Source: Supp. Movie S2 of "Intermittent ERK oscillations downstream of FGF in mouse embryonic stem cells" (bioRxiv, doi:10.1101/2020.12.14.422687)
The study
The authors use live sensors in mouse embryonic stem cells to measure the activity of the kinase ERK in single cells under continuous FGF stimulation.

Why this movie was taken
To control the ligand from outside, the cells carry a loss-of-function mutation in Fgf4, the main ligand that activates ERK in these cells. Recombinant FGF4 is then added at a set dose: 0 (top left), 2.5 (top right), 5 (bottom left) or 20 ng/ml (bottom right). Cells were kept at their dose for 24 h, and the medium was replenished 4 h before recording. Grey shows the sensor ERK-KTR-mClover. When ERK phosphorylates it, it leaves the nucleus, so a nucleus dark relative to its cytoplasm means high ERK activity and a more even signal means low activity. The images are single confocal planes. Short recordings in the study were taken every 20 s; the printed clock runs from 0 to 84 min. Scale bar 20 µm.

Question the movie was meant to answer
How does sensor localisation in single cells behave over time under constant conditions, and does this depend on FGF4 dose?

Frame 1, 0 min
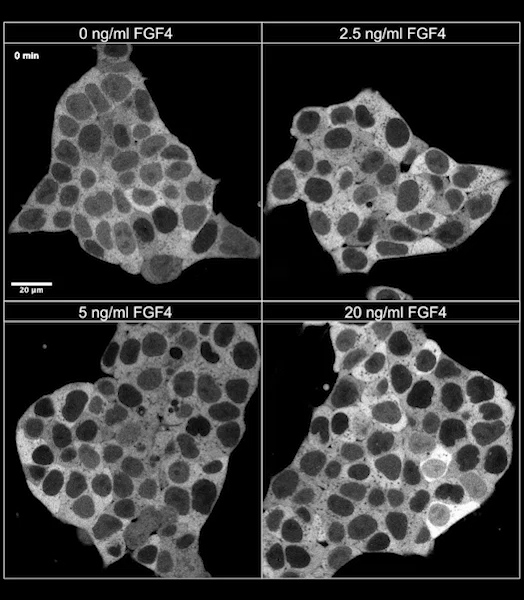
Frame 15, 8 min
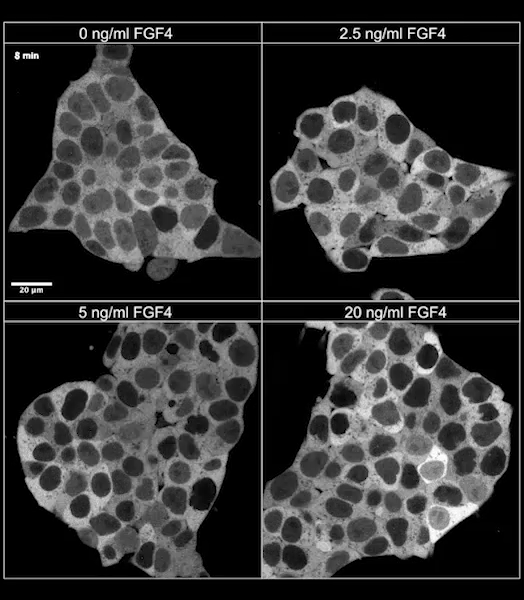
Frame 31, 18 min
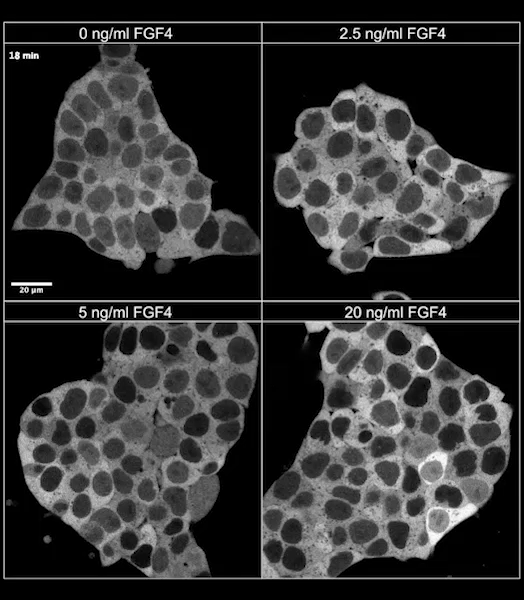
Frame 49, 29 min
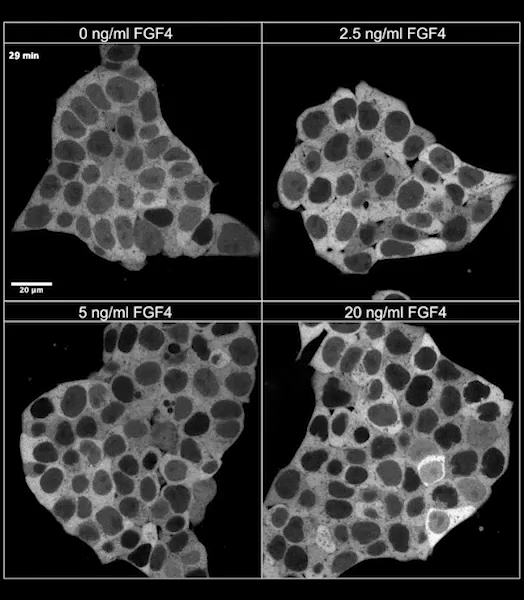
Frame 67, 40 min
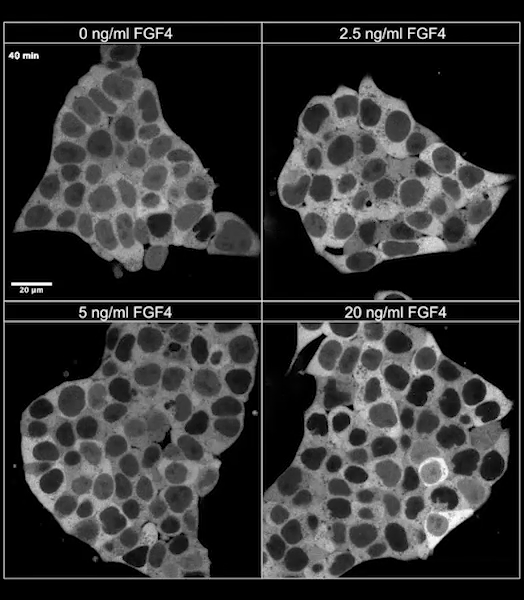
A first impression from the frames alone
Strong sensor depletion precedes mitotic entry at every dose, including without FGF4. Seen: all three darkest nuclei without FGF4 later lose their outline (7–8, 42–43 and 56–57 min), and the first of these cells cleaves at 31–32 min. The second and third were already dark at the start, so depletion can last at least 40–55 min before breakdown. Similar sequences occur with FGF4. Established: the original ERK-KTR can respond to Cdk1 in zebrafish embryos (PMC7615346). Inference: either late-cycle CDK activity exports the sensor, or there is an FGF4-independent rise of ERK in G2. In the first case, some 'sustained high ERK' cells at 20 ng/ml would be late-cycle cells.

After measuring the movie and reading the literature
ERK sensor leaves nucleus before division without FGF4
In all 11 dividing stem cells measured, with or without added FGF4, the nucleus was depleted of the ERK sensor just before division, an event the authors already report and trim as not ERK; only two cells, both without FGF4, showed the strong depletion for 40-55 minutes or more.

What cannot be tested comes first. The cause would need MEK and CDK1 inhibition aligned to envelope breakdown, a CDK1-insensitive sensor, or phospho-ERK staining in staged cells. The only MEK-inhibited movie contains no clear mitosis in the frames sampled, and none was found in its control panel.

What is seen is clear. In 11 of 11 measured dividing cells, at all four doses, the nucleus is depleted just before its outline fills in. The cleanest case, at 2.5 ng/ml, has steady nuclear brightness until about 11 min before breakdown, then falls by almost half (48 to 26; mixed level afterwards 72). Without FGF4, the three highest cytoplasm-to-nucleus ratios of 38 nuclei in frame 1 belong to three neighbouring cells that break down at about 7-8, 40-43 and 56-57 min. Two of them are dark from the first frame, so their depletion lasts at least 40-55 min.

Several measurements narrow the claim. The long plateau was counted in two adjoining cells only. At FGF doses some cells are barely distinct until shortly before breakdown: a 5 ng/ml cell has earlier dips as deep as its last one, and the 20 ng/ml edge cell is near its dose median. At 20 ng/ml, 11 of 41 continuously tracked nuclei, and at 5 ng/ml 3 of 36, stay dark without dividing, so most sustained dark nuclei are not about to divide within the movie. A bright cell without FGF4 may be a fourth division without strong depletion, or may leave the plane.

The best explanation for the final dip is a mitotic kinase, probably CDK1 (inferred). The authors state that the pulse just before division is insensitive to MEK inhibition, judge it unlikely to be ERK, and delete about 7 min of short traces. They plot it at every dose and in long mutant traces. None of their plotted short MEK-inhibitor traces shows a division, so that statement rests on their text. Phospho-ERK is nearly absent without FGF4 on blots, though single-cell staining has a few outliers. In zebrafish, the original sensor responds to Cdk1.

What is left is the plateau in two cells. A related-cell effect, an ERK rise, or a slow trend in nuclear brightness could also give it, and the long mutant traces show no evident common 40-min step. A flat plateau is not scored as a pulse, so the paper's counts would hardly change.

Conclusion: a correct observation whose main point the source paper already reports and handles; the remainder is a small sensor caveat.

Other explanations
(1) FGF4-independent ERK rise in G2. For: plateau not tested with MEKi; a few high outliers at 0 ng/ml in single-cell pERK. Against: MEKi-insensitive terminal pulse by text, low pERK overall. About 10% for the dip, 20% for the plateau. (2) Adjacent, perhaps related cells with a shared unusual state or low expression, mitosis coincidental. For: the three adjoin, mixed level only about 70; at FGF doses no comparable onset-to-mitosis plateau stands out. Against: depletion holds after dividing by each cell's own mixed level (about 0.5 at start, about 0.34 at the end). About 20% for the plateau. (3) Slow growth, dilution or geometry: the authors' Fgf4-mutant traces climb across the cycle. About 15% for the plateau. (4) Focus or display artefact: neighbours are stable in the same frames; under 3%.

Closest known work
Nearest: PMC8918804, published version of the source (opened in searched passages): same sensor, cells and experiment; terminal MEKi-insensitive exclusion already reported. Left as new: only the length of depletion in two cells. PMC7615346 (opened): original ERK-KTR responds to Cdk1 in zebrafish embryos; modErk-KTR removes this; it cites late-G2 Cdk1-dependent reporter activity in colorectal cancer cells. Differs in organism; with its modified sensor C/N falls 2-3 min before mitosis. PMC7658048 (blastocyst ERK-KTR): not in the open collection. PMC7880687: CDK translocation sensor, seen only in search results.

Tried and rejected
Darkness as a predictor of division at 5 and 20 ng/ml: rejected, 3 of 36 and 11 of 41 whole-movie nuclei stay dark without dividing. A long plateau as a rule at all doses: rejected, seen in 2 cells; one 2.5 ng/ml cell is flat until about 11 min before breakdown. Movie S1 as a MEKi test: no usable mitosis. First segmentation gave no output and was replaced. One 2.5 ng/ml track rejected (gap). Low expression as sole cause: disfavoured by nucleus/mixed-cell ratio. The printed clock (about 36 s per file frame) was used rather than 20 s.

